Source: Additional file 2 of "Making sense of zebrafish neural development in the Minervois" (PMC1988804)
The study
The report summarises talks on zebrafish neural development. One topic is the posterior lateral line primordium, a group of cells that arises next to the otic vesicle, travels to the tip of the tail and deposits small cell groups that become neuromasts. A stripe of the chemokine SDF1 guides it through the receptor CXCR4; CXCR7 is a second SDF1 receptor.

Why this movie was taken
It shows the primordium in a living cxcr7 morphant zebrafish embryo (cxcr7 knocked down with a morpholino). Companion movies show the primordium in a claudin-GFP line and in a cxcr4b mutant. Green is probably the same claudin-GFP reporter, which labels lateral line cells, but the caption of this file does not say so. Single panel; printed clock from 0 to 118 min, 60 frames, so about 2 min apart. Embryo age, orientation and scale are not given.

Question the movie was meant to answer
How do the primordium as a whole, its different regions and its individual cells behave over time when cxcr7 function is reduced?

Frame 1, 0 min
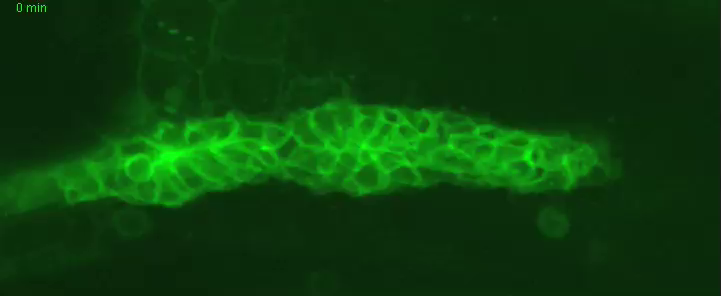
The posterior lateral line primordium is a cohesive epithelial collective, and here its membrane reporter (probably claudin-GFP) outlines almost every cell. In wild-type embryos, leading cells read the SDF1 stripe through CXCR4b, while trailing cells gather into rosettes, with their constricted apices meeting at a centre, and are shed as proneuromasts. CXCR7 is expressed mainly toward the rear, where it is thought to bind and remove SDF1, so that the uniform stripe becomes a local gradient the group can follow. The movie tests whether the front and rear stay coordinated when this second receptor is reduced.

At the start, the tissue is continuous and still patterned. The tapered end made of small, packed cells is probably the leading tip, since the opposite end thins into a strand of cells like those a primordium leaves behind. In the rear bulge, elongated cells converge on an intense membrane focus, as in a rosette, and a second, weaker focus lies mid-body. Reduced CXCR7 has therefore not abolished epithelial organisation. A shallow waist separates the two domains, which could be normal preparation for deposition or early stretching. A round cell beside the rear focus may be entering mitosis. One frame cannot show whether the group is migrating.

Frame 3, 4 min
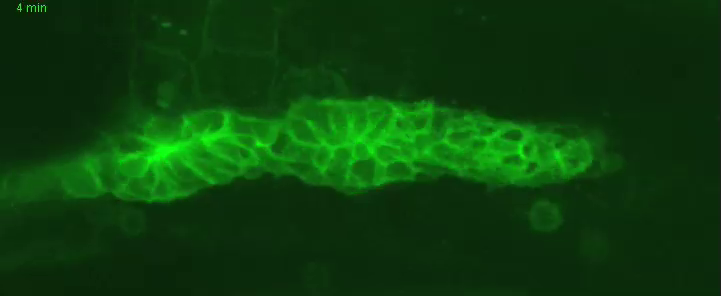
The primordium holds its two-domain organisation and makes little, if any, net progress in these 4 min. Its tip and rear shift slightly backward, but so do the surrounding skin or muscle outlines and the isolated round cell nearby, so most of this is embryo drift; measured against those neighbours, any advance is at most a fraction of a cell length. The wild-type group would also move only a short way in this time, so this is not yet evidence of a stall.

Elongated cells around the mid-body focus now fan out more clearly, as in a second rosette. Apical constriction can build this arrangement, but a small focus change could equally have revealed one already present. The rear rosette keeps its strong focus. The waist still has a small intercellular gap beside a continuous bridge of cells, so front and rear remain attached. The rounded rear cell has lost its crisp outline without visibly dividing, so mitosis remains unproven.

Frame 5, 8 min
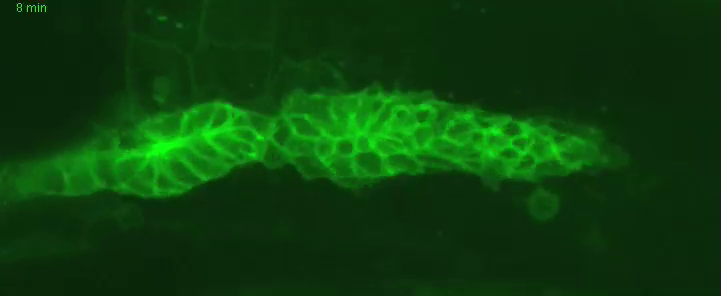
The two domains stay joined while the bridge between them narrows, which suggests that front and rear are beginning to pull unevenly on this link. The rear rosette keeps its elongated cells and intense focus almost in place relative to the neighbouring skin or muscle outlines. The tip advances by perhaps half a cell length and changes from blunt to tapered, so some front cells are probably protruding or crawling. Part of the reshaping could be a focus shift, and the displacement is too small to establish a migration rate.

At the waist, the dark compartment I called an intercellular gap is now fully outlined by membrane and about cell-sized, so it may be a cell interior. A second dim pocket opens beneath it, leaving less bright tissue in the link. Remodelling of cell contacts under tension would do this, as would ordinary preparation for deposition. The mid-body rosette persists, so the front domain retains its epithelial order.

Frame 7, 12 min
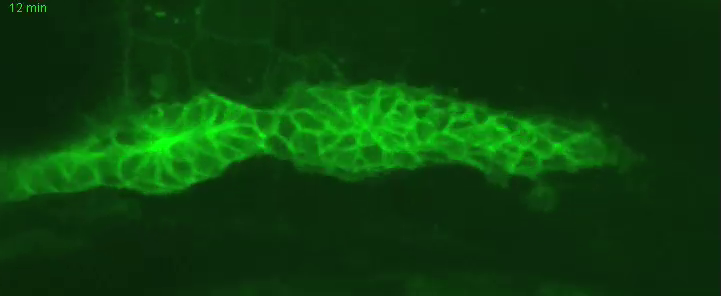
The leading end creeps forward while both rosettes stay almost in place, so the front is probably moving ahead of the rest. Dim front cells extend about a cell length beyond the tip by 10 min, and the well-labelled tip follows by only a third to half a cell by 12 min, while neighbouring tissue outlines drift slightly backward. That order fits protrusion followed by partial cell-body advance, probably guided by CXCR4b. The isolated round cell next to the tip fades, though, so a focus change may contribute.

The bridge is now readable as several closely joined cells with continuous shared borders. The second pocket I described there is therefore probably a cell interior too, and my inference that bright tissue was being lost was too strong. The link keeps roughly the same width, so its cells hold their junctions without obvious further thinning. Elongated cells still converge at both foci: reduced CXCR7 leaves this apical organisation intact so far.

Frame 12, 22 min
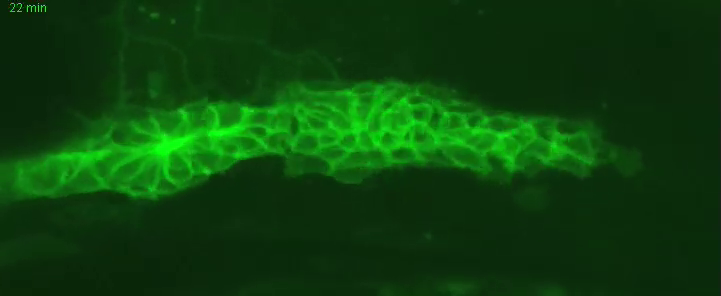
The front pauses, and the link between the two domains remodels instead of tearing. The leading dim cells gain almost nothing after 14 min, and the well-labelled tip ends slightly behind its 12 min position. The earlier advance was therefore not sustained, and some of it may have been focus change, since the round cell beside the tip keeps fading.

The rear rosette's focus stays put while the cells joining it to the front domain shift forward by about a cell width and broaden, filling the waist gradually. The peak on the rear domain's margin flattens too. Tension there has probably eased, with cells rearranging against a stationary front. The cell-sized pocket at the junction narrows by 16 min into a dark slit across part of it, so it could be a squeezed cell or an intercellular gap; tissue on either side still connects. Low on the front domain, a flap reaches rearward, though compression sharpens its edge. Both rosettes persist, so apical organisation outlasts this failure of steady advance.

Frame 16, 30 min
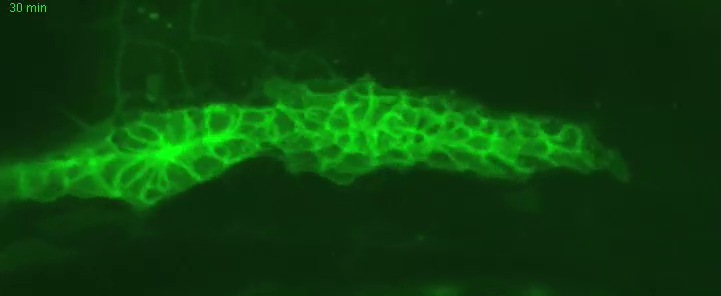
The rear domain closes up on a stalled front, so the group shortens instead of advancing. Allowing for a slight backward drift of the whole field, the rear rosette's focus gains about a third of a cell, the well-labelled tip holds its place, and only the dim cells beyond it retract, by about half a cell. A front that loses traction or guidance while the cells behind keep moving would do this. When leading cells are slowed in other embryos, followers catch up and the primordium compresses like a concertina [PMC12190344]. Whether reduced CXCR7 spoils the SDF1 signal at this front is a guess.

Within the rear domain, a second apical spot on the side facing the link draws nearer to the main focus, from nearly three cell widths away to about two and a half, as compression or apical constriction would predict. Wedge-shaped cells converge on the main focus, and the lower margin sharpens into a peak.

The dark slit at the junction rounds up by 26 min and is then lost among closely packed outlines, so it was probably a squeezed cell or a gap that closed, not the start of a tear. Above it, a dim flap of front-domain cells spreads rearward over the waist, suggesting that some cells are protruding the wrong way. The mid-body fan is becoming harder to read among small polygons, through rearrangement or a change of focal plane.

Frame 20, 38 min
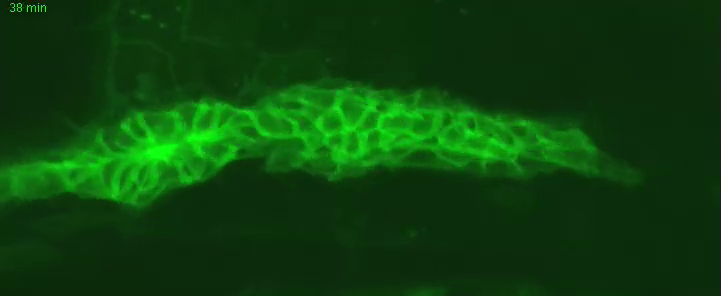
The front domain now stretches in opposite directions, which suggests its cells are motile but not aligned. Allowing for a backward drift of the whole field, the dim leading cells reach about a cell length further forward, steadily over the interval, as the well-labelled tip tapers behind them. Meanwhile, the lower flap beside the waist extends rearward and cells at the junction shift toward the rear rosette. Many front cells lengthen along the body axis, as opposing traction would do, though a focus change may add to this.

In the rear domain, the broad cell over the second apical membrane streak narrows and is replaced by slender, wedge-like outlines. That streak moves rearward relative to the tissue outlines while the main focus stays nearly fixed among them, so the two apices are now only about two cell widths apart. Apical constriction or crowding from the front could do this. Rosette organisation thus continues under reduced CXCR7, but the rear does not follow the tip in this interval.

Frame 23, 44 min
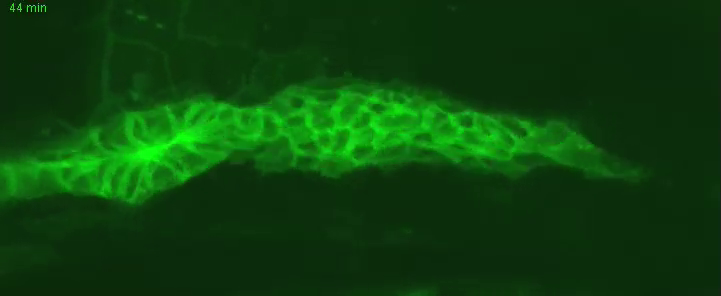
The junction cells are pulled or pushed into the rear domain, while the leading tip still probes forward. Judged against neighbouring tissue outlines, which drift slightly backward, cells at the link move rearward by about half a cell and the lower flap reaches back across the waist, filling it progressively. The dim tip gains roughly half a cell over the same time, so front-to-rear disagreement continues without a tear.

In the rear, the second apical streak keeps its reduced distance from the main focus, and by 44 min a thin, intense membrane bridge connects them. The main focus itself slips rearward by perhaps a third of a cell, giving back part of the ground it had gained by 30 min. Apical constriction, or crowding from the front, could align these apices along one shared axis; a tilt in focus is a weaker alternative. Apical constrictions also move together, and can fuse, when leading cells are slowed by altering SDF1 [PMC12190344], so the stalled front may be helping to merge two rosettes here. Wedge-shaped cells still converge on both streaks.

Front cells now look like compact polygons rather than elongated ones, so the lengthening I noted at 38 min was transient or partly a focus effect.

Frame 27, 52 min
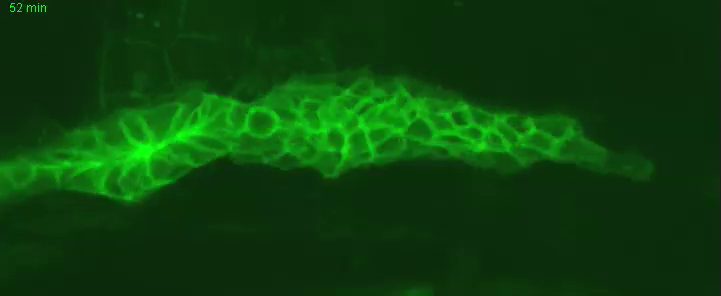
A cell in the link between the two domains rounds up, probably to enter mitosis, so proliferation seems to continue despite reduced CXCR7. A squarish outline beside the rear rosette becomes rounder by 50 min and a crisp circle, wider than most neighbours, by 52 min. In other epithelia, such rounding comes from cortical tension and swelling while cell contacts persist, and here neighbours still enclose the cell. Outlines sharpen across the whole tissue in this frame, so a focus change may exaggerate the event; only two daughters would prove division.

The dim leading tip gains about a third to half a cell, mostly after 48 min, and ends in a blunt lobe, while the rear focus stays put. The front therefore still explores without bringing the rear along. Both rear apical streaks remain joined by the thin membrane bridge, which makes a momentary focus tilt less likely and supports a real alignment of apices. A dim bulge on the rear's upper margin swells by 48 min and then subsides, probably a short-lived protrusion.

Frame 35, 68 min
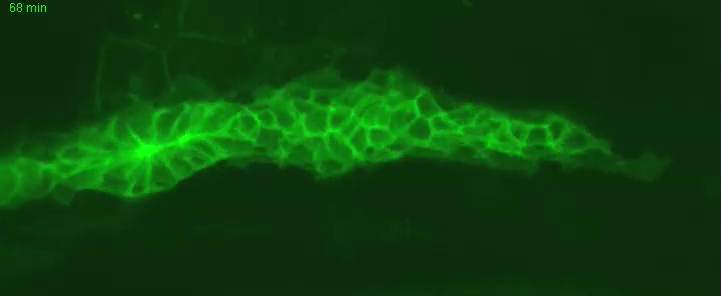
The primordium keeps building its rear rosette and probing at its front, but its body goes nowhere. More slender wedge cells now radiate around the almost stationary rear focus and line the apical streak reaching toward the link, so cells there are probably being recruited into the rosette. Low CXCR7 therefore spares apical constriction while the rear gains little forward drive.

The leading dim cells advance about a cell length by 62 min, then stall and spread into a broad, ragged edge, while the well-labelled tip barely follows. Dim flaps also appear along the front domain's upper margin and on both margins of the rear, as if cells were protruding without a shared direction. They may belong to the flat superficial cells known to extend lamellipodia beneath the skin [PMC7688310].

The rounded link cell shrinks by 54 min, and by 56 min its dark interior is covered by membrane signal, as when the optical plane grazes the surface of a sphere. By 58 to 60 min the outline has gone. The cell therefore probably left the focal plane, and no pair of daughters appears in its place. The small round outlines there at 66 to 68 min may be other cells.

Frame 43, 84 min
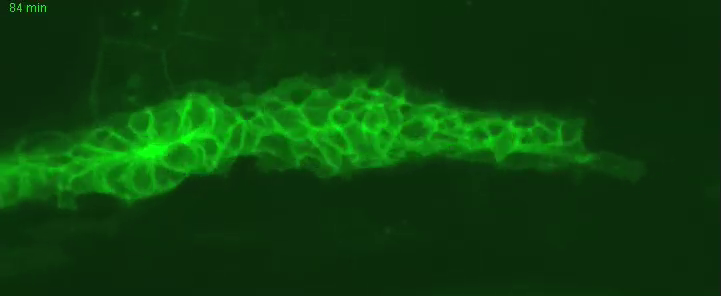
The rear rosette separates into a more compact, better bounded unit, while the front loses ground. Round cells in the link shift rearward and crowd against the rosette through 78 min. A notch then cuts into the lower margin there, and by 82 to 84 min slender cells stand across the narrowed waist. Continued apical constriction, with cells sorting between the two domains, could produce this boundary. It resembles preparation of a proneuromast, but the rosette is not left behind: its focus edges forward by about a third of a cell, and nothing has been deposited.

The leading dim cells retract by rather more than a cell length, mostly gradually, and the well-labelled tip behind them becomes blunt; neighbouring tissue outlines drift back much less. The probing at 62 min therefore again won no lasting ground, perhaps because front cells lose traction, or lack a stable SDF1 gradient.

Several rosette cells now look broad rather than wedge-shaped, through crowding or a shifted focal plane. A tiny dark gap opens at the upper waist, but cells below it still connect both domains.

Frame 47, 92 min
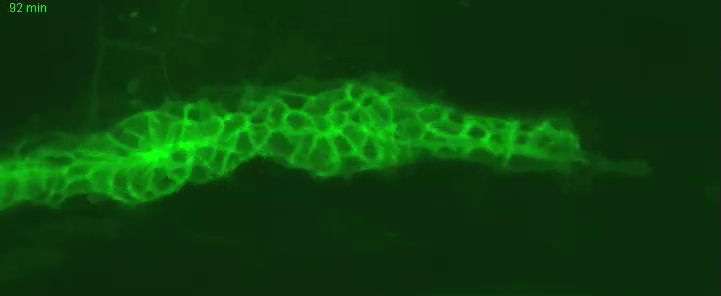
A cell in the rear rosette rounds up against the apical focus and probably divides, so proliferation seems to continue while migration stalls. Its broad outline tightens into a thick-rimmed circle from 86 to 90 min. At 92 min two smaller compartments, one touching the apical focus and one beneath it, fill the same outline with a membrane between them. That is what rapid cytokinesis would leave; without a nuclear label it remains an inference. In other pseudostratified epithelia, cells also divide beside the apical surface.

The rosette's focus stays put while its apical streak lengthens toward the link. The lower notch opens into a shallow curve and closely joined cells fill the tiny upper gap, so the separation I noted at 84 min was at least partly reversible and is not progressing to deposition. In the front domain, slender cells again converge mid-body, so its rosette was probably obscured or loosened rather than lost.

The dim leading process thins and gains at most a third of a cell, while the well-labelled tip does not follow: protrusion still fails to become traction for the group.

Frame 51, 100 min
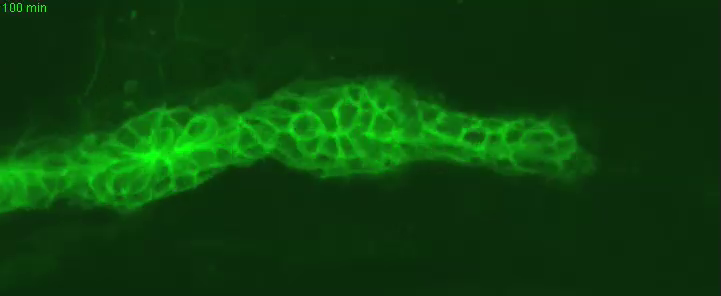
The front gives up its latest probe while the rear rosette tightens, so the primordium still makes no net progress. The leading process thins by 96 min to a thread tipped by a small knob, which stays almost where the process had reached and is barely detectable by 100 min. A short ragged fringe remains on a blunter, rounded tip. A withdrawing cell leaves such a retraction fibre while its far end still adheres, so this may be slow withdrawal instead of a sudden recoil. The whole tissue also shifts focus at 96 min, which could account for part of the loss.

The rear focus stays put as its surrounding cells become petal-like, radiating from a more compact centre. Apical constriction thus continues with reduced CXCR7, but is not coupled to forward movement. The waist narrows from above as the upper margin dips, and link cells slant and lengthen into a continuous bridge. Tension or renewed sorting of the two domains could do this; nothing detaches.

On the front side of the waist, a polygonal cell rounds up from 96 min into a crisp, enlarged circle, probably for mitosis; it has not divided yet. The two compartments left by the rosette cell at 92 min are still recognisable at 94 min, but become hard to follow once the focus shifts.

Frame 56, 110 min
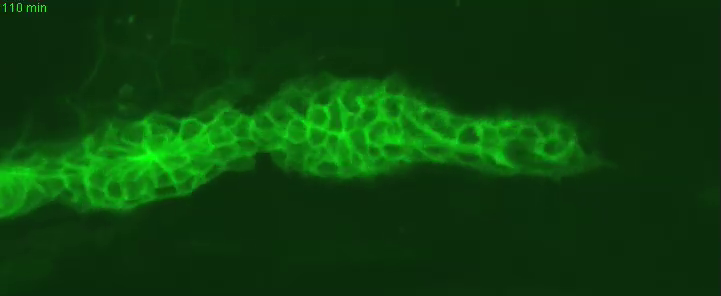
The link between the domains narrows again, probably because rear and front cells are sorting apart while still sharing junctions. From 104 min, long slanted link cells give way to small polygons that shift rearward by about half a cell. By 108 to 110 min a lower flap of rear-domain cells draws back, leaving a sharp notch, yet closely joined cells bridge the waist above it. As the earlier notch partly closed, this need not lead to deposition.

The rounded cell on the front side of the waist stays circular through 106 min and has probably divided by 108 min: two smaller round cells, touching along a shared border, lie on opposite sides of its former centre. Wedge-shaped cells converge beside them on a clearer mid-body focus, supporting persistence of the front rosette.

The rear's petal arrangement loosens into polygons, and its second apical spot fades, perhaps partly through focus. Behind it, in the trailing strand, apical membrane has gathered into a third focus with cells fanning from it by 104 min and a constriction separating it from the rear rosette. That may be another rosette forming or coming into view.

The dim leading process regrows by nearly a cell length, but the well-labelled tip stays put: cxcr7-depleted tissue can still protrude, without carrying the group forward.

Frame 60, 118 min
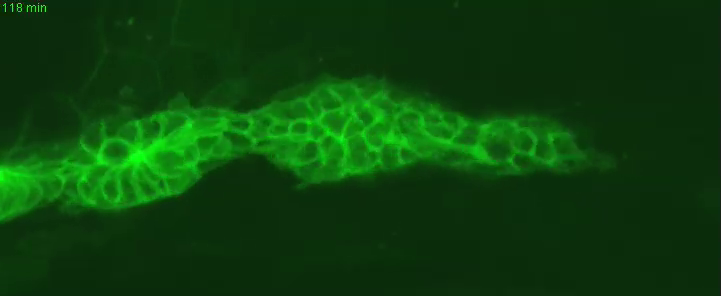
The two domains pull apart without separating: the link stretches into a narrow strand of axially elongated cells. Its compact polygons lengthen from 114 min, and the sharp lower notch opens into a broad arch. A lens-shaped dark pocket, either a gap or a dim cell, opens beneath the strand with thin tissue still closing it below. The rear focus slips rearward by about two-thirds of a cell while neighbouring outlines barely move, so rosette contraction may load the link from behind. Shared borders still bridge it.

In the rear, a single main focus remains, with slender cells lined up like petals along its lower side. A cell above it rounds up by 114 min and stays circular, probably in mitosis; a large cell near the leading end is also round at 114 min. Neither divides on camera. In the trailing strand, the third apical focus is now intense and set off by the constriction behind the rear rosette.

The leading process holds its reach, and the front domain puts out a ragged flap beside the waist instead. Over 118 min, this cxcr7-depleted group thus kept its cohesion, rosettes and protrusive activity, but its tip gained only about a cell and neither main domain was deposited. This is consistent with lost front–rear coordination; without a control here, CXCR7's specific role remains inference.

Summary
The primordium is a cohesive epithelium. In wild type, CXCR4b at the front reads SDF1, while rear CXCR7 is thought to sequester it, giving the group a local difference in signalling. In this morphant, two rosette-bearing domains stay joined for 118 min and barely travel. The leading cells repeatedly probe and lose ground: they advance by 12 min, pause and retract a little by 30, reach forward from 38 to 62, retract by 84, thin to a thread by 96, and regrow only partly by 118. The link fills, narrows at 84, recovers at 92, and stretches into a strand by 118 without breaking.

The rear is not an anchor. Against the drifting tissue outlines, its focus gained about two-thirds of a cell from 12 to 30 min and a little over one cell by 92 min, then lost about half of this; the tip's net gain is about one cell. Those outlines may also move. Within the rear, two apical foci drew together, from nearly three cell widths apart at 24 min to under two by 92, and one main focus remained at 118.

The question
The movie answers partly. As a whole, the group creeps by about a cell. Wild-type primordia move about 0.8 µm/min [PMC7688310], some 95 µm in this time, and cxcr7 morphants stall or average about a quarter of the wild-type speed [PMC1847803], so this embryo fits the known phenotype. The regions behave differently: the front protrudes without sustained traction (44, 92, 118 min), while the rear first closes up on it (30) and later slips back (118), poorly coordinated with the tip. Individual cells elongate, become wedge-shaped and round up, and two probably divide, but changing focus prevents tracking most of them. With one embryo and no control here, lost rear directionality is consistent with reduced CXCR7 but unproven; weak front guidance would look similar.

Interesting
1. Two rear apical foci converge as the front stalls, and a third focus builds in the trailing strand, with a fan of cells by 104 min. Slowing of leading cells is known to fuse rosettes, and slowing of trailing cells to split them [PMC12190344], so tension along the group may set rosette number here too. The convergence is gradual and fairly sure; focus could have revealed the third rosette, which might be an early proneuromast. "No deposition" therefore applies only to the two main domains. Test: longer, wider z-stacks with an apical marker.

2. The link stretches late, losing about a quarter to a third of its width between 92 and 118 min, as the rear focus slips backward. Rosette contraction or opposing traction may load it. Tension is likely, its source uncertain. Test: laser-cut the strand and measure recoil, with and without a Rho-kinase inhibitor; mosaic wild-type rear cells would test whether CXCR7 there restores movement.

3. Cells round up in several regions, and two circles are replaced by paired smaller cells: one in the rear rosette at 92 min and one in the front domain at 108 min. Proliferation thus probably continues when migration stalls, adding to crowding. Test: image histone-labelled nuclei in three dimensions and compare division rates with wild type.

